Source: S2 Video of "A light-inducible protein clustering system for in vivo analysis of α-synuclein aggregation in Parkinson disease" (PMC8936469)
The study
The authors build an optogenetic tool for studying α-synuclein, the protein that accumulates in Parkinson disease. They fuse proteins to CRY2olig, a blue-light-responsive plant photoreceptor (mutant Arabidopsis cryptochrome 2), and to the red fluorescent tag mCherry, and use the constructs in cultured cells and in mouse brain.

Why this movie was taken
It shows the control construct LIPA-Empty (CRY2olig-mCherry without α-synuclein), transiently transfected into living HEK-293T cells and filmed on a confocal microscope at 37°C. Single panel, greyscale; the brightness is taken to be mCherry, i.e. where the construct is and how much there is. Expression may differ between cells. The caption gives blue light (488 nm, 15.5 µW/mm2) every 30 s, each followed by a 5 s acquisition at 555 nm; the methods instead say a frame every 2 min. The printed clock runs from 0:00:00 to 0:41:34 (read as h:min:s) over 47 frames, about 54 s apart on average. Scale bar 10 µm.

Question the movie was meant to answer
Does the distribution of the mCherry signal change during blue-light stimulation and, if so, when, where in the cells and in which cells?

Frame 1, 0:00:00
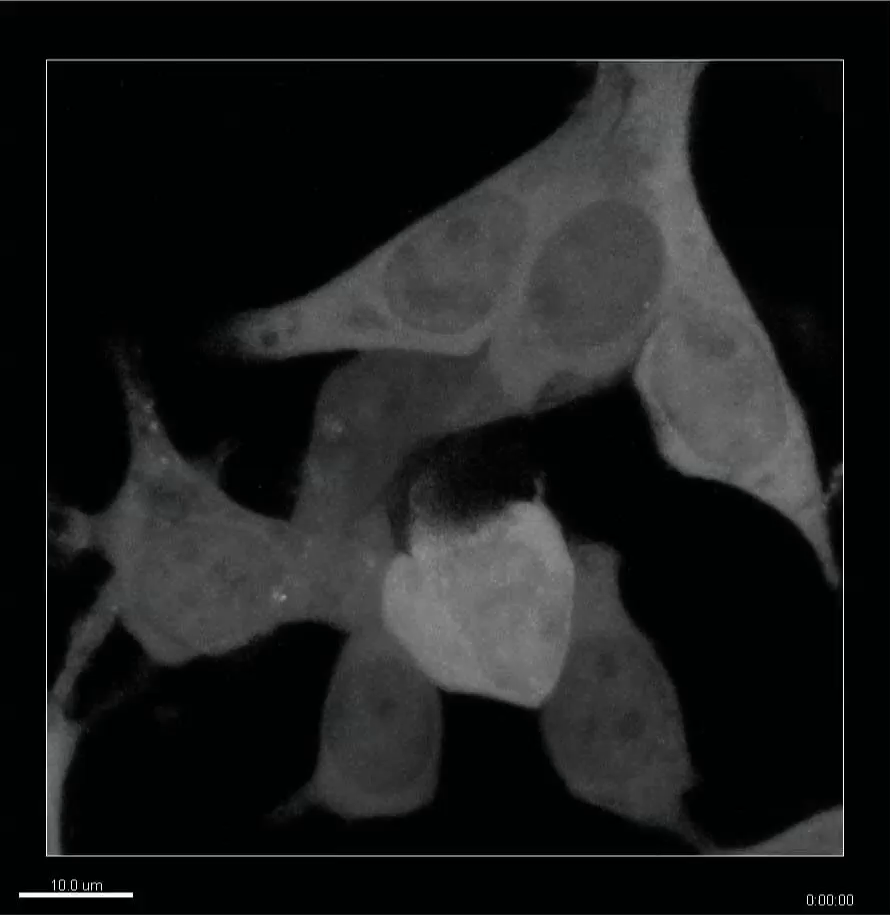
These are HEK-293T cells carrying a light-switchable protein, CRY2olig-mCherry, with no α-synuclein attached. CRY2olig is a cryptochrome mutant that binds a flavin. In other work, blue light absorbed by the flavin makes it self-associate into clusters within minutes, and the clusters disperse again in the dark (PMC5482817). Repeated 488 nm pulses should therefore keep the protein activated, while 555 nm imaging reads out mCherry with little or no activation. The control asks what CRY2olig does on its own, and so what cannot be credited to α-synuclein.

At time zero the construct is mostly dispersed, as expected for inactive, soluble protein. mCherry fills the cytoplasm smoothly out into the processes and also occupies the nuclei, in several cells at a slightly lower level than the cytoplasm. Darker patches inside several nuclei are probably nucleoli that exclude it. Expression differs between cells: the compact central cell is about 1.5 to 2.5 times as bright as the cells touching it, but only about 10–25% brighter than the elongated cell at the right. This could matter because, in other cells, CRY2 clustering speeds up with concentration (PMC5482817).

A few small puncta already exist, chiefly in the left-hand cell and its process. They may be vesicles, probably lysosomes holding degradation-resistant mCherry, or pre-existing clusters. One frame cannot separate these, so any light response must be judged against them.

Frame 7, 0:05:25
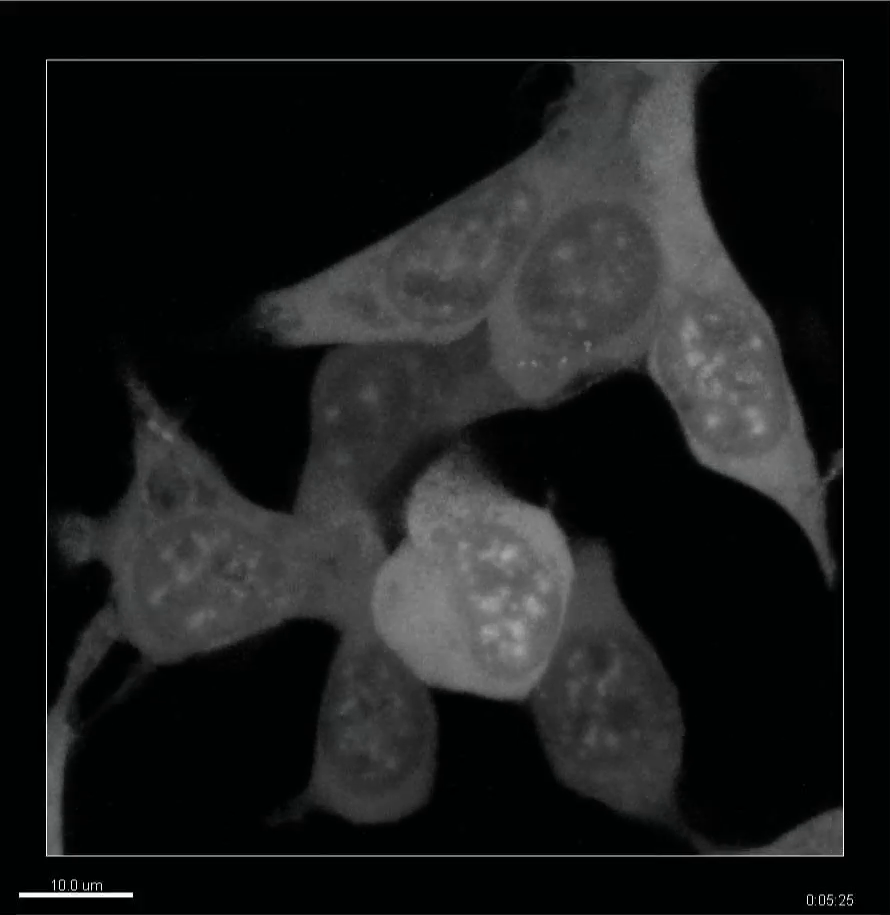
Blue light has switched CRY2olig into a self-associating state, and the protein gathers into clusters almost only in the nuclei. By 0:01:48, the first new image after the light cue, irregular foci about 1 µm across have formed in essentially every clearly visible nucleus, and the pattern then changes little to 0:05:25. That is too fast for new synthesis, so existing protein has condensed. The nucleoplasm between foci loses at most a few per cent, however, while mean nuclear brightness in the section rises by about 3–8%; protein from other levels of the nucleus, or from the cytoplasm, may have contributed.

The cytoplasm stays smooth, apart from a few new puncta near one upper nucleus. Concentration alone cannot explain this: the brightest cell's cytoplasm holds more mCherry than dim nuclei that do cluster. In HeLa cells, CRY2olig gathers within the nucleus at sites that overlap nuclear speckles, the bodies rich in splicing factors (PMC5482817), and speckles are the likeliest scaffold here too, although nothing in this movie marks them. Cytoplasmic oligomers could be too small to resolve. Clustering therefore needs no α-synuclein.

The brightest cell also spreads by 3–4 µm into the adjacent gap while the upper-left process shortens by about 2 µm, probably ordinary motility.

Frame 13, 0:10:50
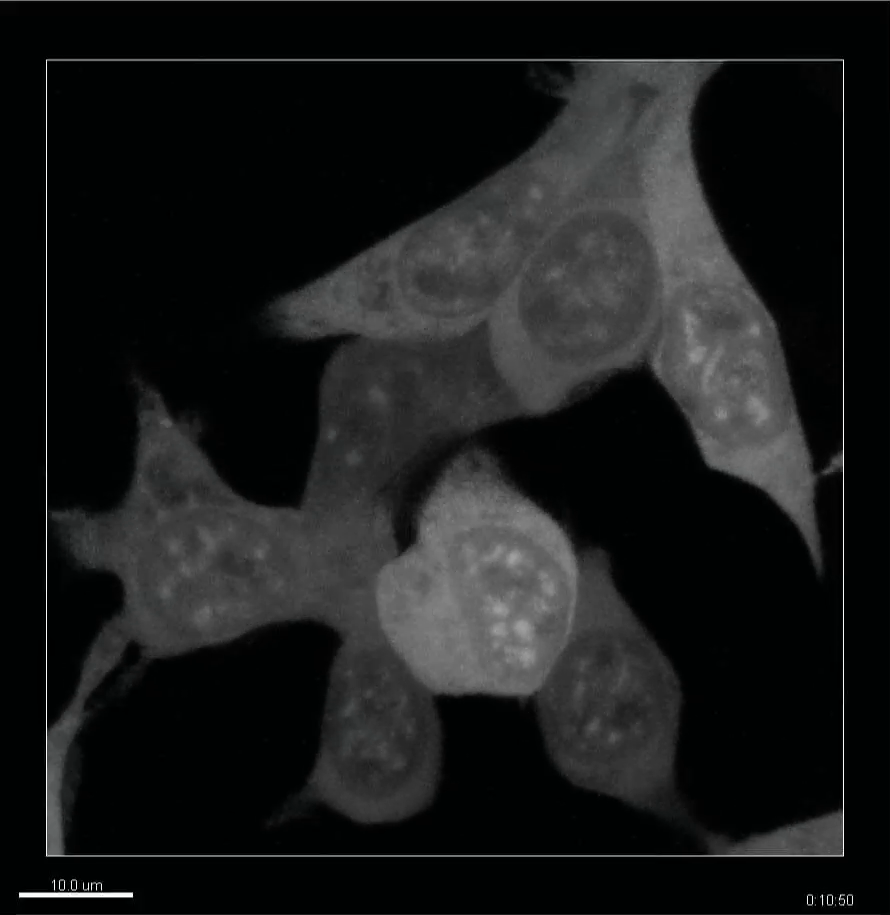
The CRY2olig response has reached a plateau: repeated light maintains the nuclear clusters but does not visibly build them up or extend them into the cytoplasm. Each nucleus that had foci still has them at 0:10:50, with no clear overall gain in number or brightness, so the first light exposure probably recruited most of the protein that can condense there.

The foci do change shape and arrangement. In the right-hand nucleus, some look more elongated or joined by 0:10:50. Clusters may be merging or following chromatin, but nuclear rotation or a small focal shift could look the same.

The cytoplasmic puncta below the upper nucleus mostly vanish by 0:07:14, so they were not lasting, growing clusters. Those in the left cell's process shift and fade from image to image, which fits mobile vesicles passing through the focal plane. The cytoplasm otherwise stays diffuse, and the dark gaps in the upper-left cell's cytoplasm are probably organelles that exclude the protein.

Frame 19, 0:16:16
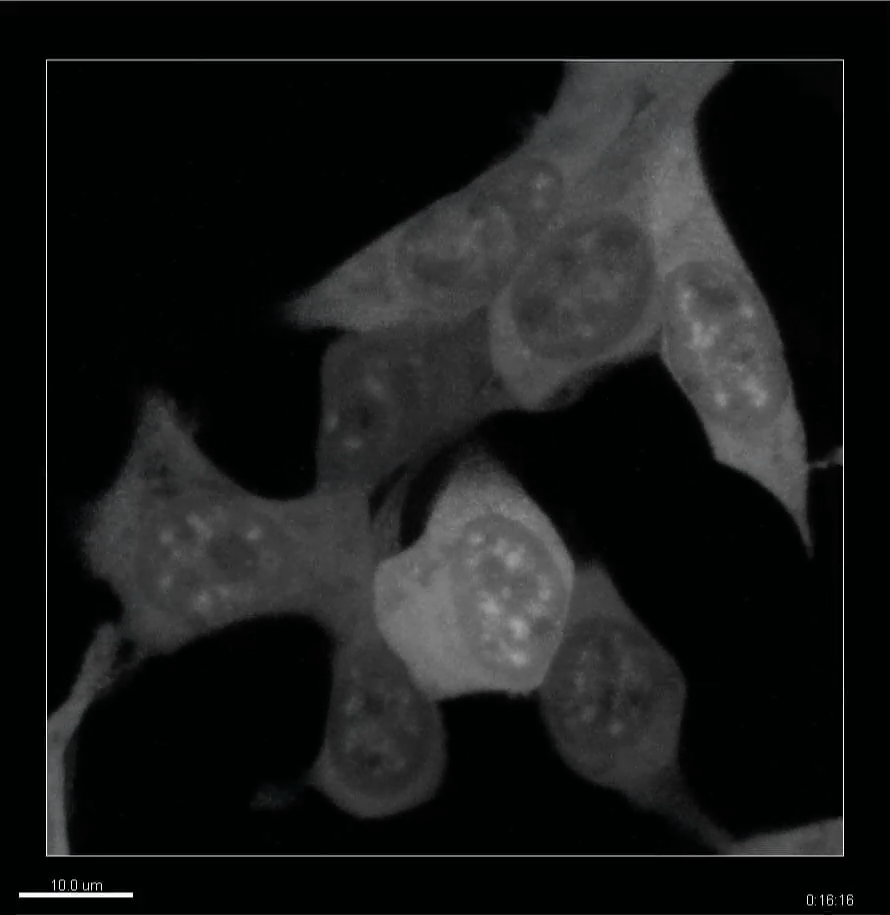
The CRY2olig response stays at its plateau: through about 16 minutes of stimulation nearly all the visibly condensed protein remains in nuclei. The brightest cell keeps its dense nuclear foci and the dim cells keep theirs, without a consistent gain in size or number. In the right-hand nucleus, the elongated foci of 0:10:50 give way to more separate, rounder ones. This weakens the idea of progressive merging. In the left cell's nucleus a rounded dark body, probably a nucleolus, comes into view where small foci had been, so turning nuclei or a changed section probably account for part of the rearrangement.

Beside the upper-left nucleus, foci present since the first minutes are now clearly seen to lie within a small, rounded, dimmer compartment, probably a nuclear lobe, a micronucleus or part of another nucleus. If so, even these clusters follow the nuclear preference. Cytoplasmic puncta still do not accumulate: the bright one in the left cell's process is gone by 0:12:39, a small one beside the right-hand nucleus is brief, and a faint pair near the top of the brightest cell at 0:14:27 does not last to 0:16:16.

The left cell's processes and the right cell's tail retract by about 2 µm, probably through ordinary actin-driven motility. Without an unilluminated control, a light effect cannot be excluded.

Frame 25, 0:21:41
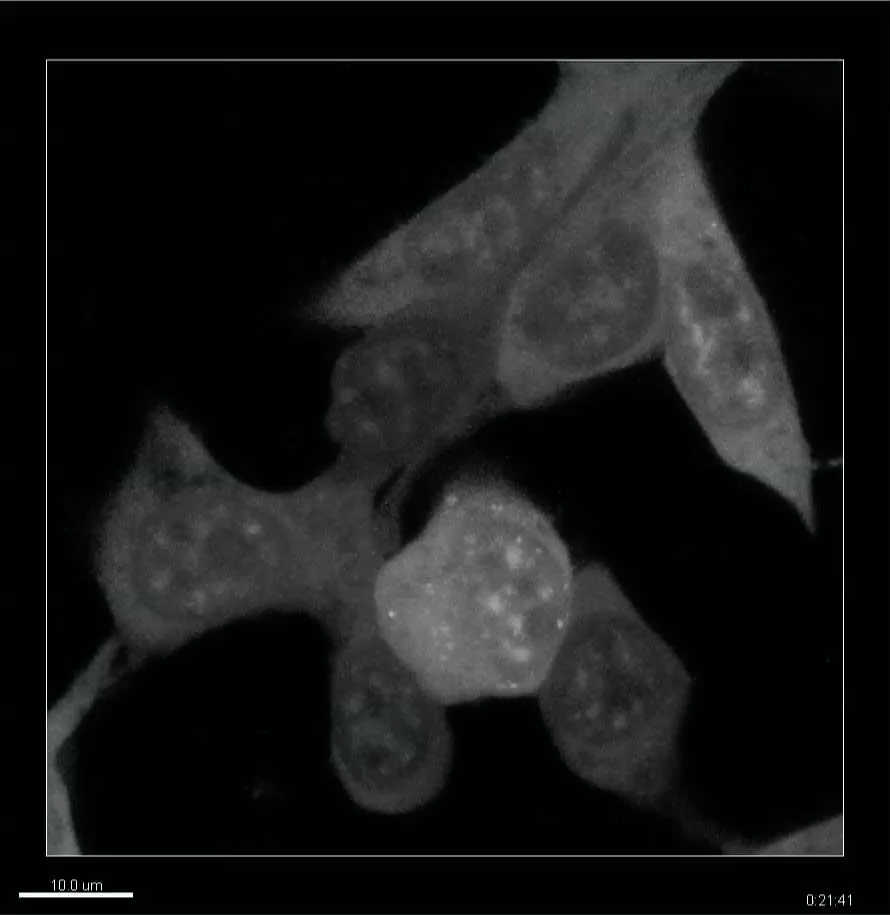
The brightest cell departs from the plateau: small, sharp puncta now appear outside its nuclear foci. The first small groups stand out at 0:18:04, in its cytoplasm and close to its edge beside the nucleus; they are sharper and brighter at 0:19:53, and by 0:21:41 puncta are scattered across the cytoplasm and near the cell edge. Highest expression fits concentration-dependent CRY2olig clustering, with cytoplasmic oligomers slowly growing to visible size. Yet the cell also rounds up as its upper extension retracts by about 1 µm, so stress-related vesicles or a changed optical section could contribute.

The earlier description of nuclear-only condensation therefore no longer holds for this cell. Elsewhere nuclear foci remain, with only a few fine puncta in the right-hand cell's cytoplasm and a brief one at the lower edge of the middle upper cell at 0:18:04.

The dim cell above also draws in its free edge from 0:19:53, becoming rounder and lobed by 0:21:41. Contractility probably drives both shape changes; phototoxic stress is possible but untested here.

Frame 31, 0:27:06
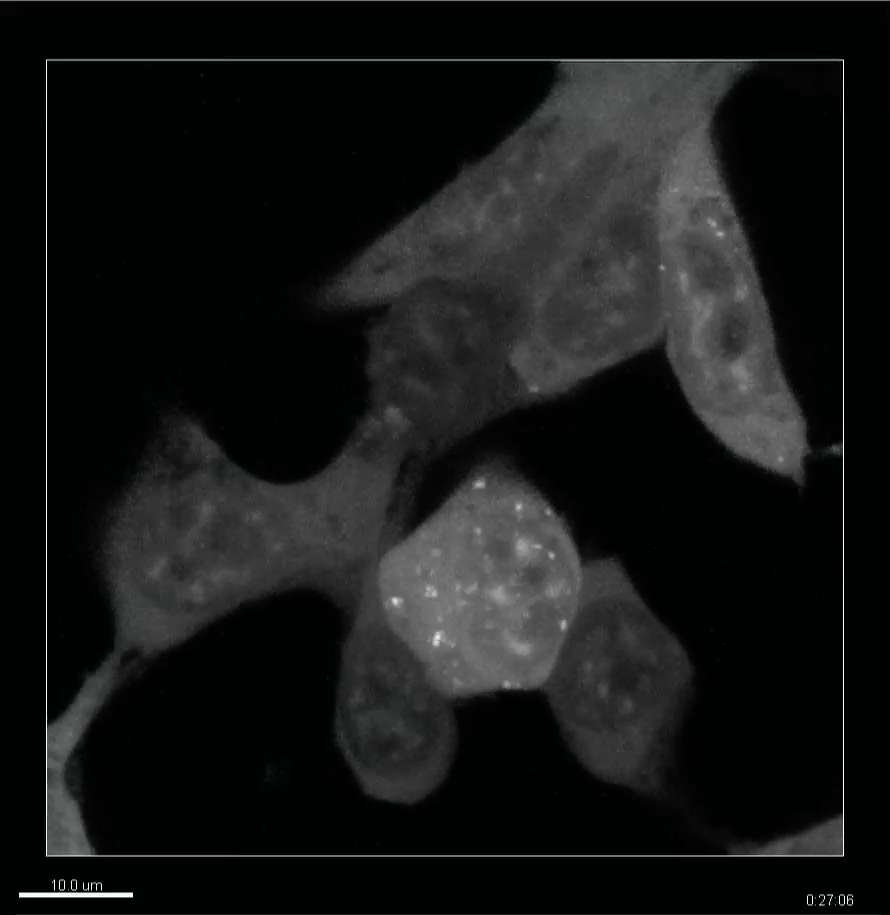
The brightest cell is now in a second, slower phase of clustering, with mCherry collecting in its cytoplasm long after the nuclei responded. Its puncta become brighter and more numerous from 0:23:29, and the area they cover in the section rises several-fold between 0:21:41 and 0:27:06. Some look elongated at 0:25:18, and by 0:27:06 several sit in small groups, perhaps as neighbouring clusters meet or the cell transports them. They persist while the cell regains a pointed upper end, so rounding or a changed optical section alone is a weaker explanation.

High expression still fits CRY2olig clustering, but the delay of about 16 minutes after the nuclear foci also allows for capture by endosomes, lysosomes or autophagy, which mCherry alone cannot distinguish. The next brightest cell, at the right, gains a few sharp puncta, mostly beside the upper pole of its nucleus and one in its tail, and the middle upper cell has one at its lower corner. Soft, rounded bodies also appear where the dim upper cell meets the left cell's arm at 0:23:29, but they move up with the dim cell's receding edge, so they probably belong to the dim cell.

Other nuclei keep their foci. These look fainter only because the nuclei dim as a whole, as bleaching would cause; their contrast is kept. A dark, rounded body, probably a nucleolus, sharpens in the right-hand nucleus. The right cell's tail retracts by about 4 µm, and the dim cell's free edge by about 3 µm.

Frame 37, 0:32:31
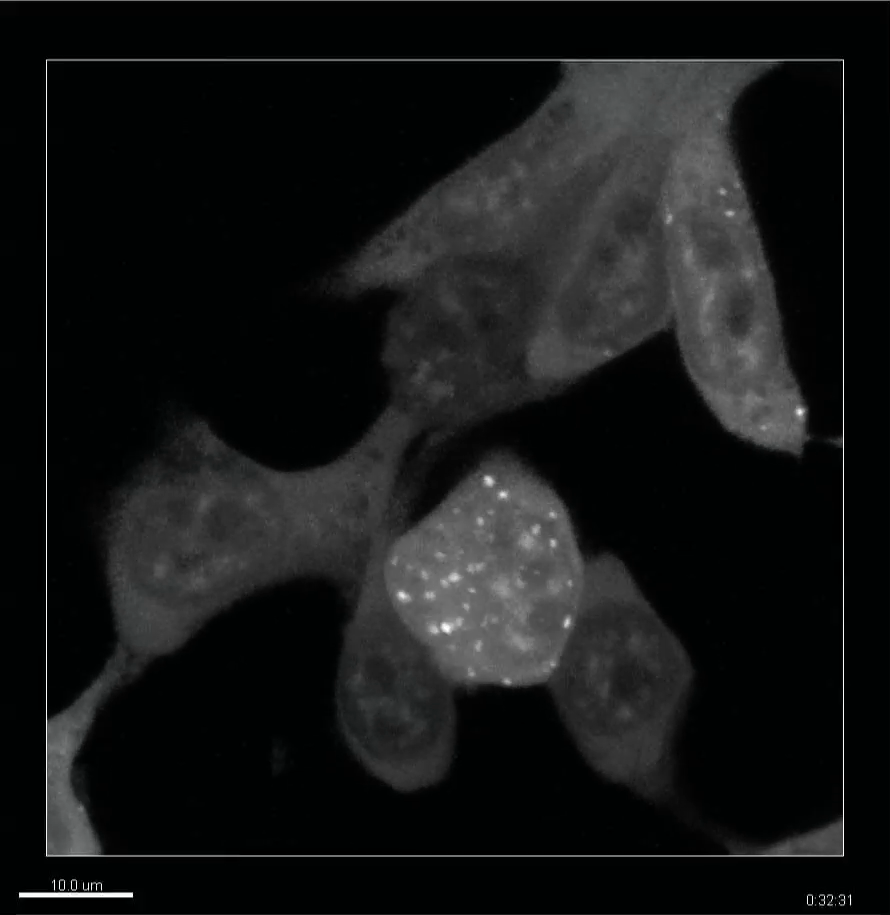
The brightest cell continues its slow phase of clustering: its cytoplasmic puncta grow brighter and more numerous through 0:28:55 and 0:30:43, and by 0:32:31 compact bodies are scattered across much of the cell, covering about twice the area they did at 0:27:06. They still hold only a few per cent of its mCherry signal in the section, so most of the pool stays diffuse. Its irregular nuclear foci look pale beside these puncta but stand out from the nucleoplasm as much as before, so there is no sign that the nucleus is feeding the cytoplasmic bodies. Steady growth under repeated light fits CRY2olig assembly, though vesicle capture remains possible.

The right-hand cell, next in expression, follows weakly, with sharp puncta near its upper end and edge and a bright one near its tail tip by 0:32:31, as the tail retracts about 2–3 µm. The fairly bright cell at the lower left shows its first punctum at 0:30:43. The dimmer cells mostly keep faint nuclear foci and smooth cytoplasm, which supports an expression threshold. The right-hand cell began only modestly dimmer than the brightest, however, so the threshold would have to be steep, or something else also differs between them.

The soft bodies at the dim upper cell's edge spread into patches and keep moving with that cell, away from the left cell's arm.

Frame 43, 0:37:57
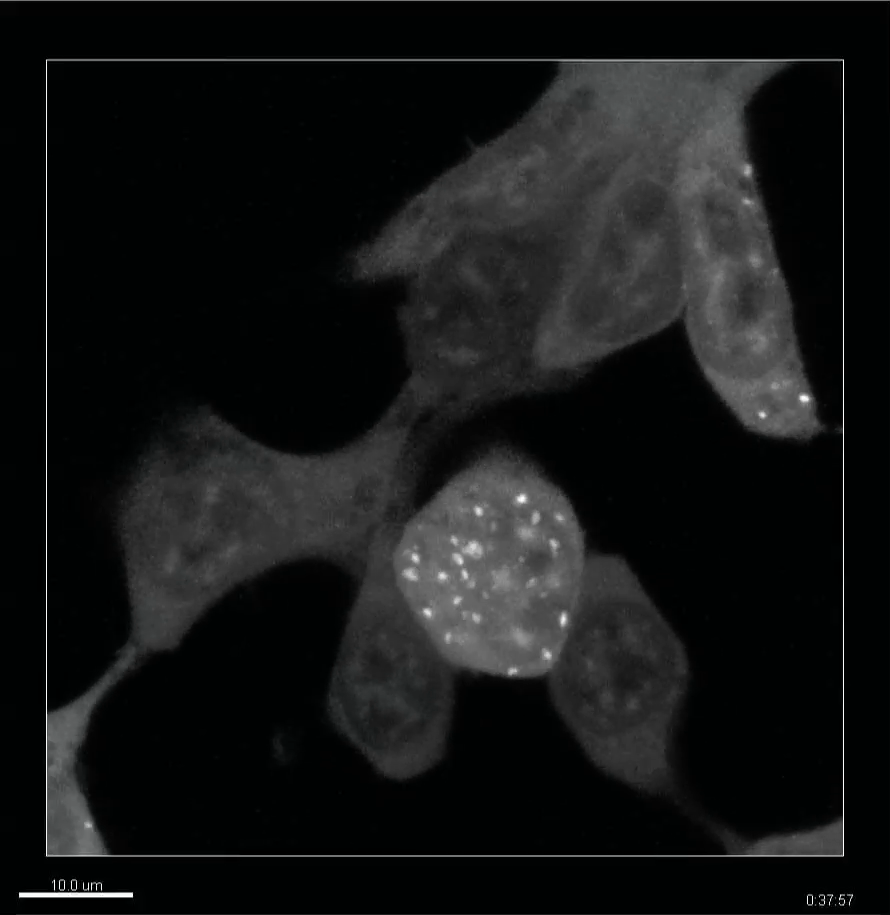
The brightest cell's cytoplasmic bodies have stopped multiplying but are still gaining protein. Their number holds at a couple of dozen, with groups rearranging from image to image, while the bodies become larger and brighter between 0:32:31 and 0:37:57. That fits a fixed set of clusters that grow by capture or fusion, although a single plane cannot tell growth from movement into the optical section. The cytoplasm still glows diffusely, so much of the protein remains unclustered despite continued light, and hazy nuclear foci persist among the sharper bodies.

The right-hand cell continues its weaker, later response: from 0:36:08 its shortening tail holds two bright puncta, with others along its upper edge. The fairly bright cell at the lower left shows one or two bright puncta, which again fits dependence on expression.

The dimmer cells still lack lasting cytoplasmic bodies. Their nuclear foci look fainter, but nucleoplasm and foci dim together, which points to bleaching or focus rather than disassembly. The dim upper cell's patches now lie among its nuclear foci and resemble them, so they are probably nuclear clusters that came into the section as the cell moved. The upper-left process retracts by about 1–2 µm.

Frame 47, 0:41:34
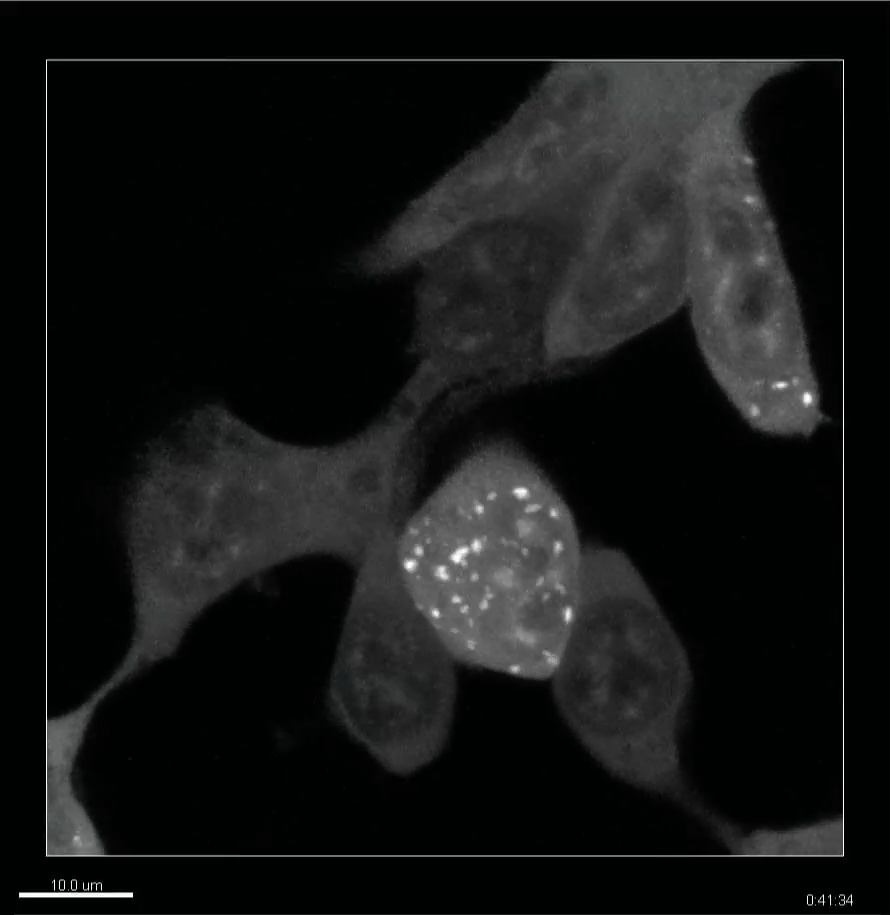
The brightest cell's cytoplasmic bodies are coarsening: separate CRY2olig-mCherry puncta are gathering into larger assemblies. By 0:39:45 several form an irregular chain on the cell's left side, and at 0:41:34 these are thick and bright, the largest covering about 1.5 µm², with other bodies arranged around a hazier region that probably is the nucleus. Clusters may be colliding and sticking, or being carried inward, but crowded vesicles would look similar. The area covered by bodies is still rising at the last image, while their number changes little, so clustering has not reached an end point; even so, the bodies hold only about 3–6% of the cell's mCherry signal in this plane.

The right-hand cell is still building up: its tail goes from two prominent puncta to a group of three or four, some elongated. The lower-left cell still shows a punctum at its edge. Dimmer cells retain faint nuclear foci and smooth cytoplasm, so the late phase still follows expression.

Over 41 minutes, then, CRY2olig without α-synuclein condenses quickly in nuclei, and later forms cytoplasmic bodies mainly in high expressers. Without a dark control, light dependence of the later phase remains unproven.

